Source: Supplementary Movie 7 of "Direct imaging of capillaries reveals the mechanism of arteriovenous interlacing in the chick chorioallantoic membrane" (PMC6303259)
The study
The authors film the chorioallantoic membrane (CAM) of living chicken embryos cultured without a shell, mostly at days 8–13, to study how arteries and veins become arranged relative to each other.

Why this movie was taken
To record blood flow directly in the capillary bed around a forming arteriole. Left: high-speed camera view through a binocular microscope, without dye or staining; the dark dots are red blood cells, which serve as natural flow tracers. It was acquired at 1000 frames per second and "reduced to 250 fps" for the animation (probably 4 ms per frame, but this is not certain). Right: processed vessel map, apparently of the same field, from a separate 50 fps video (average image); vessels appear bright, and brightness reflects the average number of red cells passing, although stationary red cells also give bright spots. The frames have no clock, scale bar or vessel labels; the age of this embryo and the magnification are not stated.

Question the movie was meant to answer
What paths do red blood cells take in and around a forming arteriole, and does the flow differ from place to place?

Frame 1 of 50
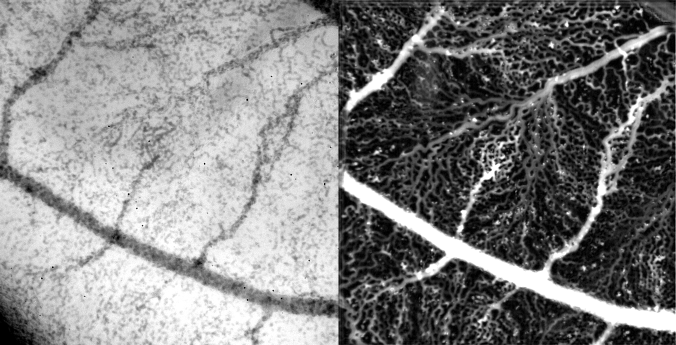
The chorioallantoic membrane is the chick embryo's breathing surface. Arteries bring it oxygen-poor blood from the embryo, a flat capillary sheet beneath the eggshell exchanges gas, and veins carry oxygenated blood back. The heart drives this circuit, and each path's resistance, set by its width, length and connections, helps determine how many red cells take it. The experiment uses those cells, nucleated in birds and dark because haemoglobin absorbs light, to trace how blood leaves a forming arteriole and crosses the capillaries.

The bed already has a hierarchy. Red cells crowd into a near-continuous dark column in the large trunk, but are scattered singly or in short files across the sheet. A short side branch, probably the forming arteriole, leaves the trunk and breaks up into a tuft of crowded capillaries, which the map shows as bright. Facing it, a dimmer vessel is joined by a fan of fine, converging channels, as expected of a collecting venule. If so, the two systems already interlock, with capillaries bridging them.

These identities rest on shape: one frame gives no flow direction or speed. Nor does crowding prove delivery. The tuft could be dark and map-bright because many cells pass through it, or because cells have stopped there. Which way cells move, and whether the tuft's cells move at all, will decide.

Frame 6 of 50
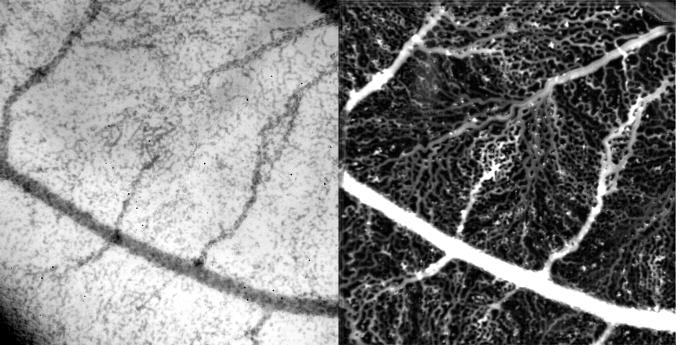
Blood is already running from artery to vein. Over these five steps, about 20 ms if each frame is 4 ms, the grain of packed red cells slides along the trunk as a coherent pattern, passing the base of the longer branch first and the short branch next. Cells turn out of the trunk into both branches, while cells in the dimmer vessel move the opposite way relative to their tree, from the fine fan toward the wide end. Flow that divides away from a trunk marks arteries, and flow that gathers from a fan marks a venule, so direction now supports the identities first guessed from shape.

The trunk is the fastest vessel here, quickest before it meets the longer branch. The venule is not far behind, whereas cells in the capillary channels move several times more slowly, as expected where parallel paths add up to a larger total cross-section.

The tuft and the dark tip below it show no detectable movement, so their crowding need not mean a strong stream. The dark spot where the longer branch leaves the trunk also persists, so it is probably a deeper light path through blood at the junction rather than a passing cluster. At a typical chick heart rate, this covers under a tenth of a beat, too little to judge pulsation.

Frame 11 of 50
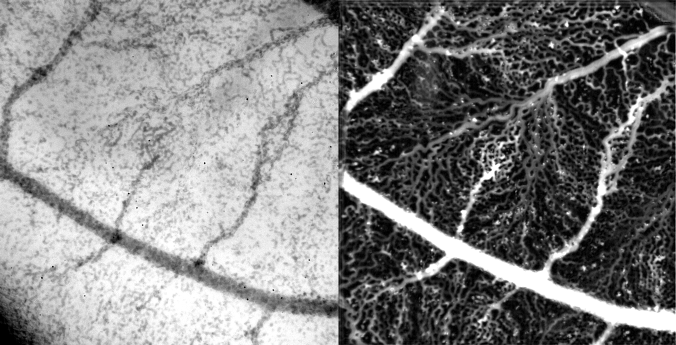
The arterial stream is losing speed while the venous stream holds. Over these five steps, the packed cells in the trunk slow to roughly three-quarters of their earlier speed, yet cells in the venule move as fast as before or slightly faster, so the two now run at similar speeds. In an elastic circulation this is what the fall after a heartbeat's push should look like: arteries feel the pulse first, and the capillary bed and compliant vessels smooth it before blood reaches the veins. Slowing from another cause cannot be excluded over so short a time. No vessel is visibly remodelled.

The longer branch carries a dense stream away from the trunk, then splits into parallel, looped strands in which cells travel at only about a third of the speed near its base. It therefore acts as a conduit at first, with slower passage, and probably more exchange, farther along. Both strands carry blood the same way. They may be capillaries being recruited into a larger vessel, but about 20 ms is far too short to see that.

The sharpest black specks do not travel with the blood, so they are probably dirt in the optics rather than stalled cells.

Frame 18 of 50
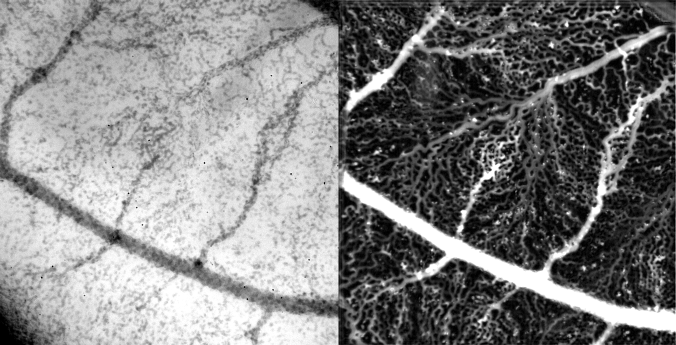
Blood swerves away before it reaches the apex of the short arteriole. Over these seven steps, about 28 ms if each frame is 4 ms, red cells climb the lower two-thirds of the stem, slowing as they go, but the club-shaped tip beyond shows no detectable movement. The crowded tuft above it is equally still, even in its single cells. Its dark loops therefore hold cells that are stalled or nearly so; plasma, which is invisible here, might still seep through.

The moving cells instead leave the stem below the tip. On the side facing the longer branch, they file through capillaries that cross to the fan and then turn toward the venule. On the other side, cells in the sheet move away from the stem and into channels that pass round the tuft to another root of the same venule. The still zone is thus ringed by moving channels. The likely reason is resistance: side paths give blood a shorter or easier way down the pressure drop to the venule than the tuft does, though pressure is not measured.

The dark spot at the stem's base persists, where a second branch also carries blood away on the opposite side of the trunk. In the CAM, large vessels lie beneath the capillary sheet, so both branches may rise there, giving a longer light path through blood.

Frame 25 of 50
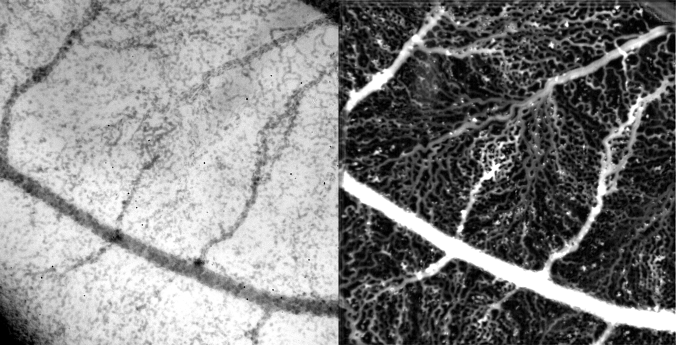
The venule is now the faster vessel. Over these seven steps, about 28 ms if each frame is 4 ms, the arterial trunk keeps slowing, to about half its speed at the start of the movie, while cells in the venule go on moving at nearly their original speed, away from the fan. Collecting vessels gather many capillary streams into one, so a narrow venule can run fast even when each capillary feeding it is slow. Its steadiness suggests that the bed between artery and vein is smoothing the arterial change.

The venule also carries a different kind of column. Its red cells form granular, roughly parallel streaks with paler gaps, rather than filling the vessel as they do in the trunk. This is what one would expect if capillary streams join side by side: at this small scale flow is laminar, so merging streams mix little. Fewer red cells, a thinner vessel or greater depth could also make it pale, as could oxygenation, depending on the illumination wavelength.

The club-shaped tip and the tuft's loops stay filled because their cells do not move. Cells continue to pass around them through the capillaries that cross from the stem to the fan.

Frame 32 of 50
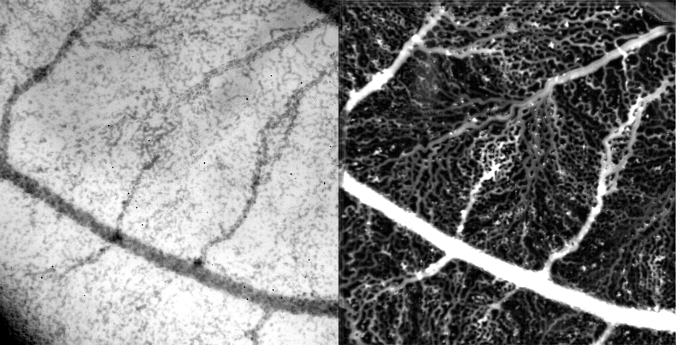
The trunk's stream goes on slowing, now to about 40% of its speed at the start of the movie. Over these seven steps, about 28 ms if each frame is 4 ms, the arterial branches slow with it, while the venule loses little. A fall that is continuous, shared by the trunk and its branches, and weak on the venous side fits the waning of one heartbeat's push. In other CAM preparations, arteries likewise show marked wall motion with each pulse while veins show almost none (PMC4696805).

The trunk's grain changes as it slows. Near the junction with the longer branch, part of the column begins as fairly smooth grey and becomes grainier. Slower cells blur less during each exposure, so this could accompany the slowing, but the whole trunk does not sharpen together. Stretches of blood with different cell packing, carried along the vessel, probably account for much of it.

The apex of the short arteriole takes no part. Its tip and tuft stay filled and still, while the stem below them keeps moving cells toward the side channels.

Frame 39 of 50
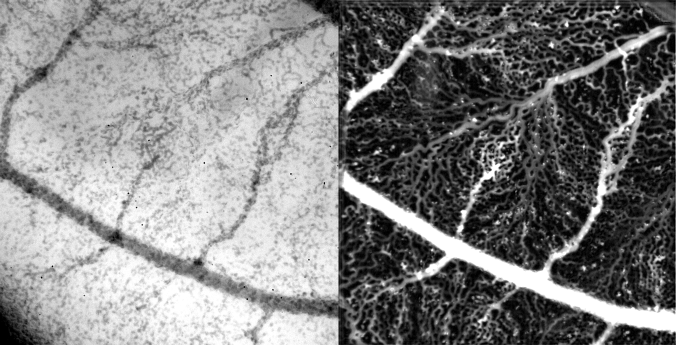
The artery continues to wind down, with the trunk at about a third of its starting speed, and the longer branch at little more than half. The venule has barely slowed. If each frame is 4 ms, the movie now spans about 150 ms, a little over half a heartbeat at the 206–231 beats per minute recorded at days 10–19 (PMC6891743). A single decline over that time is consistent with the falling phase of one beat, but no second beat has been seen to prove it. Capillary cells bypassing the tip show little of this decline, as expected if elastic arteries and narrow vessels damp the pulse before it reaches them.

Beside the short stem, sparse cells lie in slanting files, and the moving ones drift away from the stem toward the fan. These files are therefore drainage paths, carrying blood off before it reaches the arteriole's tip. Not every file is active. Many cells in the sheet keep their places while neighbours a few cell widths away move, so perfusion is concentrated in preferred channels.

No single cell completes the route to the venule in this time. Capillary cells cover only a small part of it, so the path is pieced together from connected channels whose cells all move the same way.

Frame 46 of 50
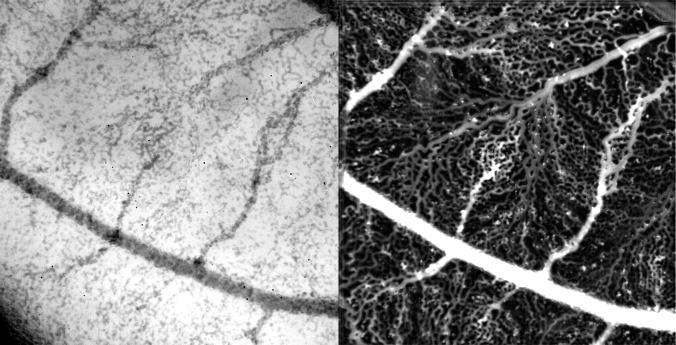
The fan drains the gap between the two arterial branches. Cells beside the short branch move away from its stem, and cells beside the longer branch move away from it in the opposite sense, so both drifts converge on the fan and then turn up toward the venule. Because blood leaves the trunk into both branches, this gap is a shared drainage territory, with a venous path lying between two arterioles. That is the alternating layout meant by arteriovenous interlacing, here seen as a direction of flow rather than only as a shape. Individual cells still cover only short stretches of it.

Over these seven steps, about 28 ms if each frame is 4 ms, the trunk slows further, to between a quarter and a third of its starting speed, and the venule begins to lose a little speed as well. The tuft's loops remain filled with stationary cells, while channels on either side of it keep moving.

The map, an average from a separate recording, stays the same in every frame and says nothing about stability here. Its bright tuft need not mean heavy traffic: stationary cells give bright spots too.

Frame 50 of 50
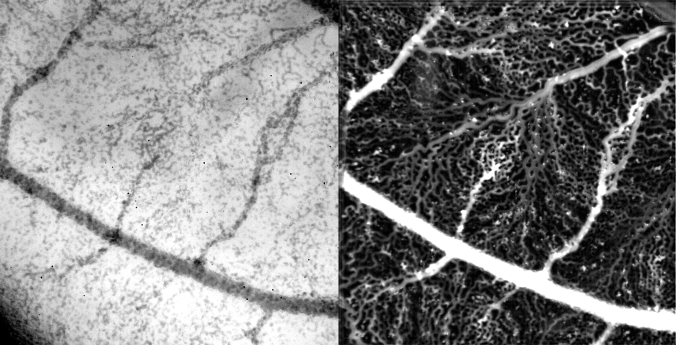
The artery ends the movie moving slowly, while the venule still runs well. Over these four steps, about 16 ms if each frame is 4 ms, grain in the trunk creeps forward at only a quarter to a third of its starting speed, having declined with no rebound, and the venule keeps roughly nine-tenths of its own. A few dark patches in the trunk, including the one at the short branch's base, hold their places as the grain around them moves, so they probably mark branch origins or overlying capillaries rather than travelling clusters.

The full movie lasts roughly 200 ms on that timing, probably most of a heartbeat. It shows that flow differs by place and over time: fast then fading in the trunk, steadier in the venule, slow in selected capillary channels, and undetectable in the short branch's tip and tuft. Blood enters the stem, leaves it below the tip, and swerves round the still apex to the venule. A venous path that skirts the tip may keep growing artery and vein apart, because the vessel ends never become the main short cut between them. That consequence is a guess, since no growth can be seen in so short a time.

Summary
The chorioallantoic membrane exchanges gas by passing red cells from arteries through a flat capillary sheet into veins. Here an arterial trunk sends blood into a longer branch and a short, forming arteriole. A fan of fine channels gathers blood into a venule between them. Direction of flow supports these identities: cells move out of the trunk into the branches, and out of the fan toward the venule's wide end.

Two patterns run through the movie. First, blood swerves round the apex of the short arteriole. Cells climb the lower two-thirds of its stem, then leave it for capillaries leading to the venule, while its club-shaped tip and tuft stay filled with cells that do not detectably move (frames 1–50). Second, the trunk slows continuously, to between a quarter and a third of its starting speed by frame 50 (about 196 ms if each frame is 4 ms). Its branches slow too, but the venule stays within roughly a tenth of its starting speed until late, and outruns most of the trunk from about frame 11. This fits the falling phase of one heartbeat, smoothed by the vessels between artery and vein. No vessel remodelling was seen, nor expected in so short a time.

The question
The movie largely answers this. Red cells go from trunk to stem, leave the stem below its tip, and cross to the fan and venule. Other channels pass round the opposite side of the tuft to another root of the same venule. Cells from beside the longer branch converge on the fan as well, so the two arterioles share a venous territory.

Flow clearly differs from place to place: fast but fading in the trunk, steadier in the venule, several times slower in the capillary channels, and undetectable in the tip and tuft. Within the sheet, many cells stay put while neighbouring channels carry moving ones.

Limits remain. No single cell was followed over the whole route, because capillary cells cover only a small part of it here. Absolute speeds are unknown without a scale bar, plasma is invisible, and one decline does not prove a heartbeat.

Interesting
1. The short arteriole's apex is crowded but still (frames 1–50). Side channels may offer an easier way to the venule, leaving the tip at nearly even pressure; a plug of cells or a temporary stop is also possible. Confidence is high for the stillness of the cells, low for the cause. Labelled plasma, longer recording and local pressure estimates would separate these. In mouse retina and zebrafish, vessels poor in red cells tend to regress (PMC8220266). This tuft is rich in cells but apparently starved of flow, so following it for hours would show whether it is lost or later opened.

2. The longer branch becomes parallel, looped strands (frames 1–50), both carrying blood away from the trunk, at about a third of the speed near the branch's base early on. Capillaries may be merging into a larger vessel, or this may be a stable plexus or pruning. Confidence that the strands exist and flow is high; that they are remodelling, low. Imaging the same site for hours to days, with flow mapping, would test this.

3. The venule carries granular, roughly parallel streaks (frames 11–50), unlike the trunk's filled column. Capillary streams may stay side by side after merging, preserving their territory of origin; depth or cell number could also explain it. Confidence is moderate for the lanes, low for their origin. Labelling cells in one feeding territory and following them downstream would test it.

